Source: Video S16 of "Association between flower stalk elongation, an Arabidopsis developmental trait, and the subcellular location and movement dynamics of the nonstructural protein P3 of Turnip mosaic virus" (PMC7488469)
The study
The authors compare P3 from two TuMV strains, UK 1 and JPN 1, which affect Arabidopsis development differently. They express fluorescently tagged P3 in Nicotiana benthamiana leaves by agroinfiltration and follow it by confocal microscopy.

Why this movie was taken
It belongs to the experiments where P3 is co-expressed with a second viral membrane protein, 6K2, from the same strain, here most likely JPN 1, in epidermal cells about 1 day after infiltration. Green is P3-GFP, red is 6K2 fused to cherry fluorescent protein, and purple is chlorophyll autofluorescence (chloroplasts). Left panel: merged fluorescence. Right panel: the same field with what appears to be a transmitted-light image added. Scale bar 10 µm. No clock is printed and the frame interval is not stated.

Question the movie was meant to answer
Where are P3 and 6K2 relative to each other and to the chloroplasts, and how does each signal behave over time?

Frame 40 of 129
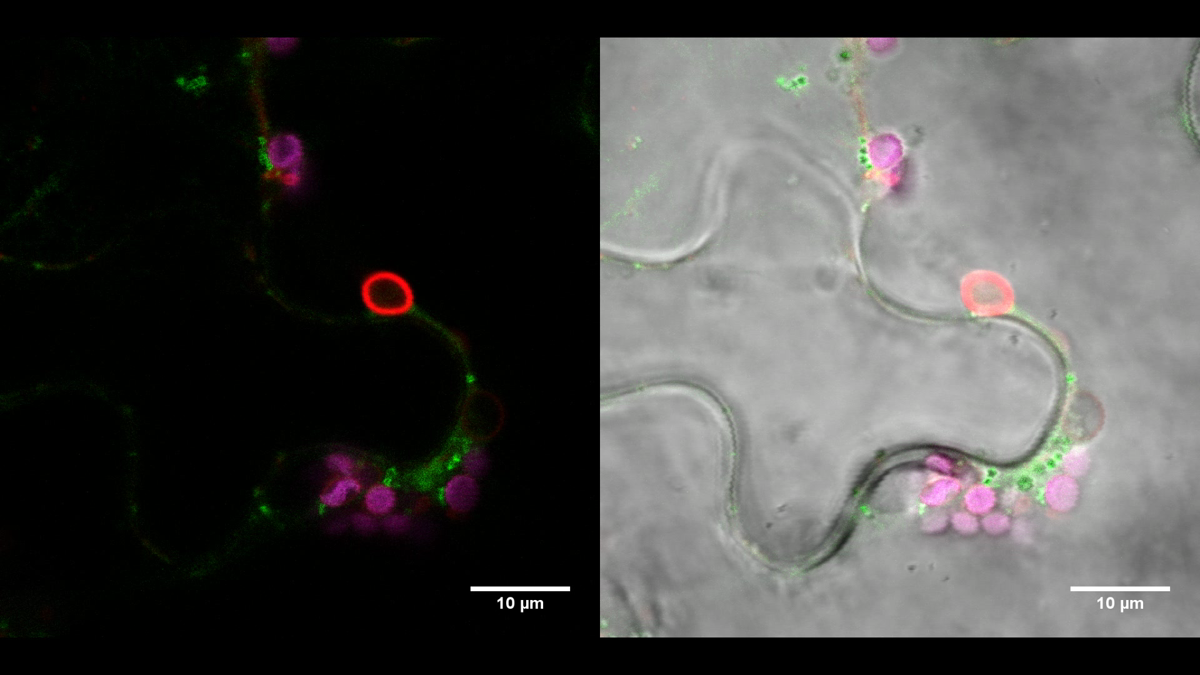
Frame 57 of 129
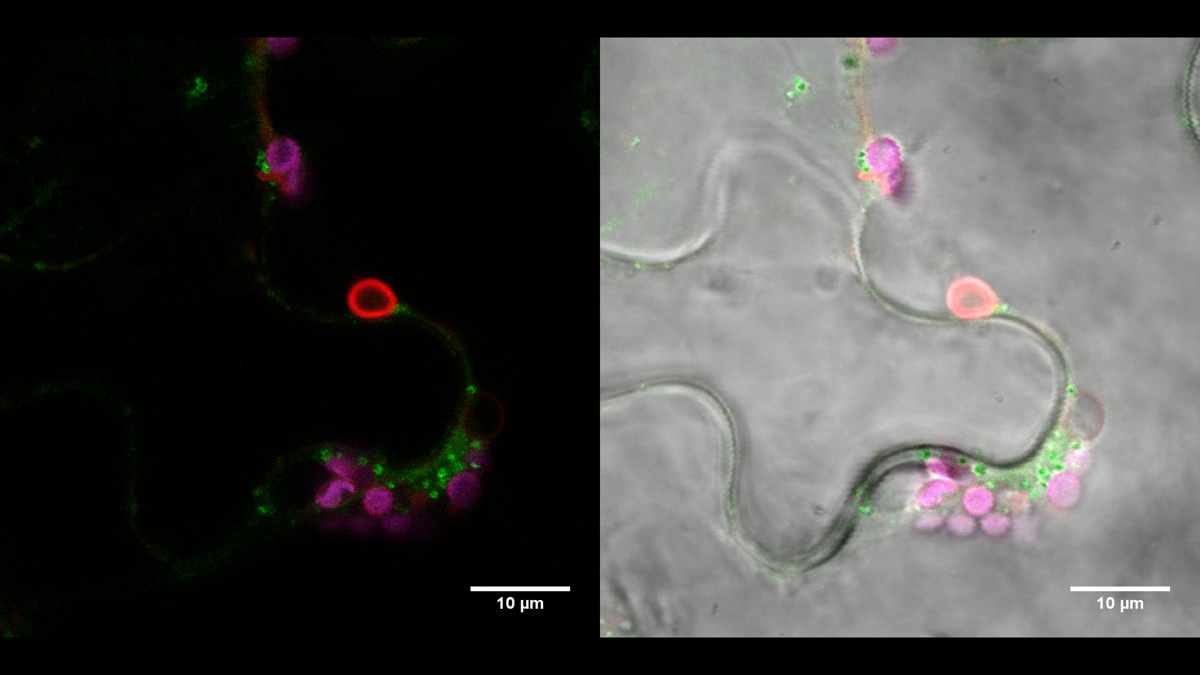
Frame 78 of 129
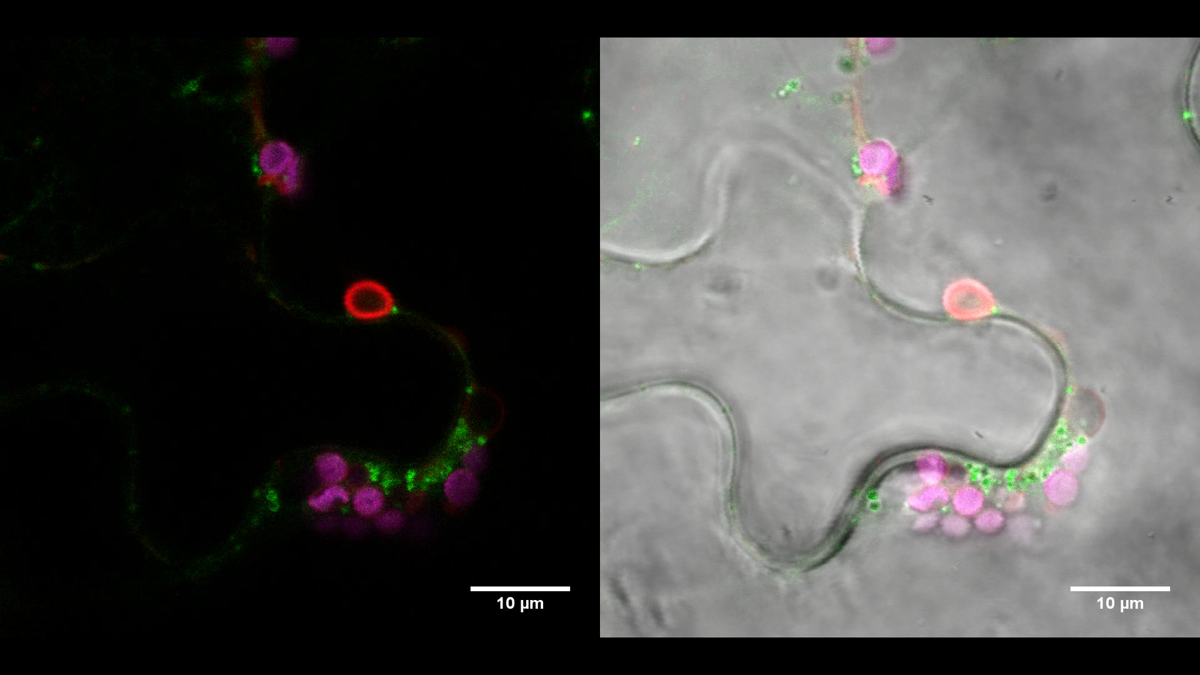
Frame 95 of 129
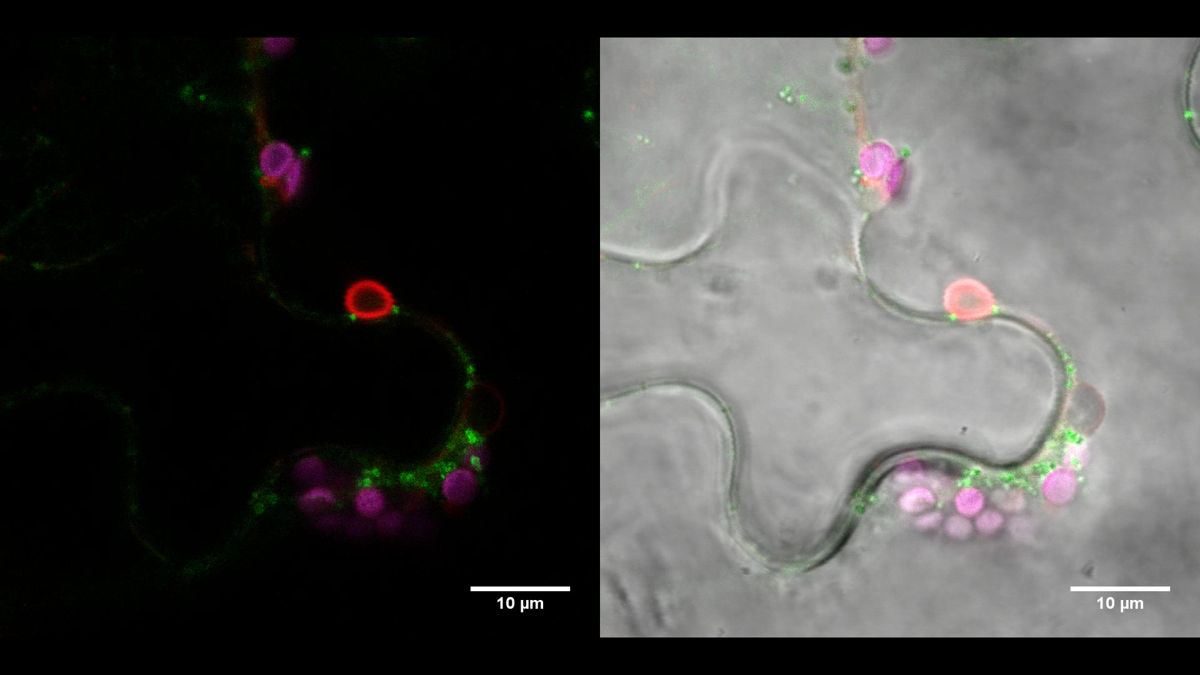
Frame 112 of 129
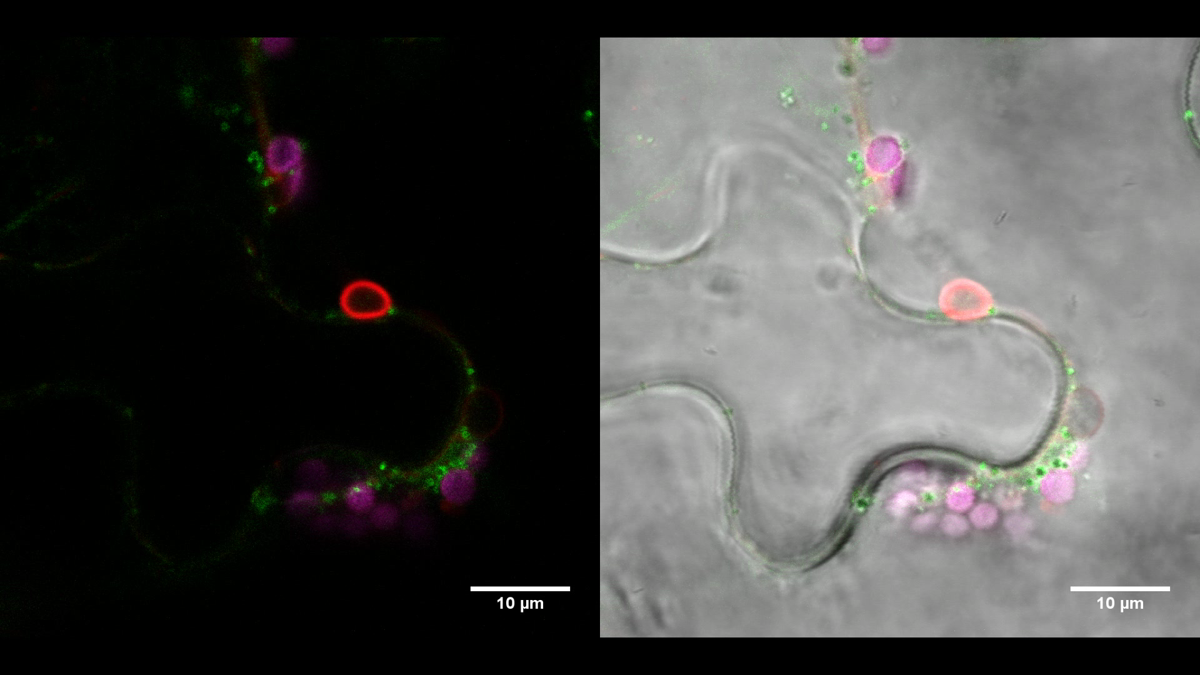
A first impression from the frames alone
Both hollow 6K2 bodies have a long-lived P3 punctum at the same kind of place, their strand-side junction. Seen: a P3 spot sits at the strand-side edge of the parked strong 6K2 compartment in nearly every image from about frame 54 to 112. A second P3 spot, or short file, sits within about 1 µm of the strand-side end of the weakly labelled body in essentially every image from frame 36 to the end. P3 bodies elsewhere keep regrouping. The notes treat the two spots separately; together they form a pattern. Inference: these could be contact sites between P3-coated bodies (possibly lipid droplets) and 6K2 membranes, or the wedge between a bulky body and the wall may simply be a trap. Two bodies cannot decide this.

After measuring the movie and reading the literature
Viral P3 dots linger where strands meet organelles
In one plant cell, small dots of a viral protein (P3) often sit where a thin strand of cytoplasm meets two bubble-like bodies edged by another viral protein (6K2), but a dot also stays where a strand meets a cell nucleus in another film, so a special bond between the two proteins is not shown.

What the claim needs and lacks comes first. To call these dots contacts one needs depth (z-stacks), a clock, proof that one dot stays, and the same wedge without 6K2 in the same strain. None can be had from these files. The nearest control, a nucleus, came out against a 6K2-specific effect.

What is seen. The file holds 22 distinct images, not 129. In one cell, a clear P3 dot sits at the strand-side edge of the strongly labelled 6K2 body in 9 of 13 images (u9-u21), and a weaker maximum in three more. Equal windows give 8 of 13 at this junction and 0-2 of 13 on the bare strand. So the preference at this body is real. At the pale body a clear dot lies within 1.7 µm in 13 of 16 images, but within about 1 µm in only 10 of 16; the reader's stronger wording fails. Nor is one long-lived dot shown: the strong-body junction nearly empties at u12, refills at u13 and is empty at u20.

What speaks against a special P3-6K2 link. In s024 (UK1 by file order) a dot sits where a strand meets a nucleus in 24 of 24 images, against 0, 6 and 0 of 24 on equal stretches of the strand. This is a single, coarse control from another strain, and a nucleus carries ER and some 6K2. I therefore favour pausing at organelle-strand junctions only moderately (about 0.55). An ER or actin node would explain both cases as well. Dots near a chloroplast (16 of 17 images) do not help, because 6K2 lies beside it.

What speaks for a link. As the strong body moved about 6 µm, a dot kept to its leading side in 4 of 4 images. In s025, the same field, a dot lies on or beside a moving 6K2 globule. Pushing, streaming on one track or depth overlap would look the same.

The source paper says JPN1 P3 moves independently of 6K2, citing these videos. The passages and figures opened do not mention junction dots; hollow 6K2 bodies are in its supplement and Figure 8. The nearest opened paper places lipid droplets beside 6K2 compartments and suggests contacts. What remains new is a modest positional preference in one cell, with its cause untested.

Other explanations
(1) P3-body/6K2-membrane contact or tether, about 0.25. FOR: leading-side dot over about 6 µm (4/4 images u3-u6); in s025 a dot lies on or beside a small 6K2 globule in u23-u30 (u30 nearly repeats u29) as it moves about 2.6 µm. AGAINST: junction nearly vacated at u12 and empty at u20; pale-body dot more than 1 µm away or weak in 6/16; nucleus junction 24/24; pushing or streaming on the same track gives the same picture.
(2) Anchorage to an ER/actin node at the strand, not 6K2, about 0.17. FOR: the paper finds P3 ER-associated and its movement actomyosin-dependent; pale-side dots stay near x=470 px. The nucleus result fits this equally well. AGAINST: at the strong body the dot shifted as the body settled (u9-u11).
(3) Bleed-through, noise or depth overlap only, about 0.03. AGAINST noise and bleed-through: discrete dots up to 187 grey levels; the bright red rim is not green elsewhere. Depth overlap is untested and likely in s025 u26.

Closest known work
Nearest opened: PMC13583387: in TuMV-infected N. benthamiana, lipid droplets cluster near 6K2-labelled replication compartments and contact sites are suggested. Same: small bodies beside 6K2 membranes. Different: dye-marked lipid droplets in infection, not P3-GFP; viral vesicle-like structures 100-450 nm, not 4-5 µm bodies. PMC7488469 (source, opened): same movies, says independent movement. Abstract only: PMC3656112 (6K2 vesicles at chloroplasts), PMC3885808 (6K2 vesicles and plasmodesmata), both a check. Cui et al. 2017 (P3 in 6K2 vesicles, cited by the source) was not found or opened. Left as new: only the junction preference of P3 dots in one JPN1 cell and the leading-side dot.

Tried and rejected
Counting file frames (only 22 distinct images). Fixed-path kymograph: missed dots off the path such as u12 (459,347); replaced by free peak detection and equal windows. Pale-body fits in s025 from u16 on fail or are poor as the body fades. Chloroplast as an unlabelled control: rejected because 6K2 lies beside it. Windows in the dense P3 cluster: mostly occupied, so uninformative. Lipid-droplet identity: dark centres in transmitted light fit it, but nothing tests it.

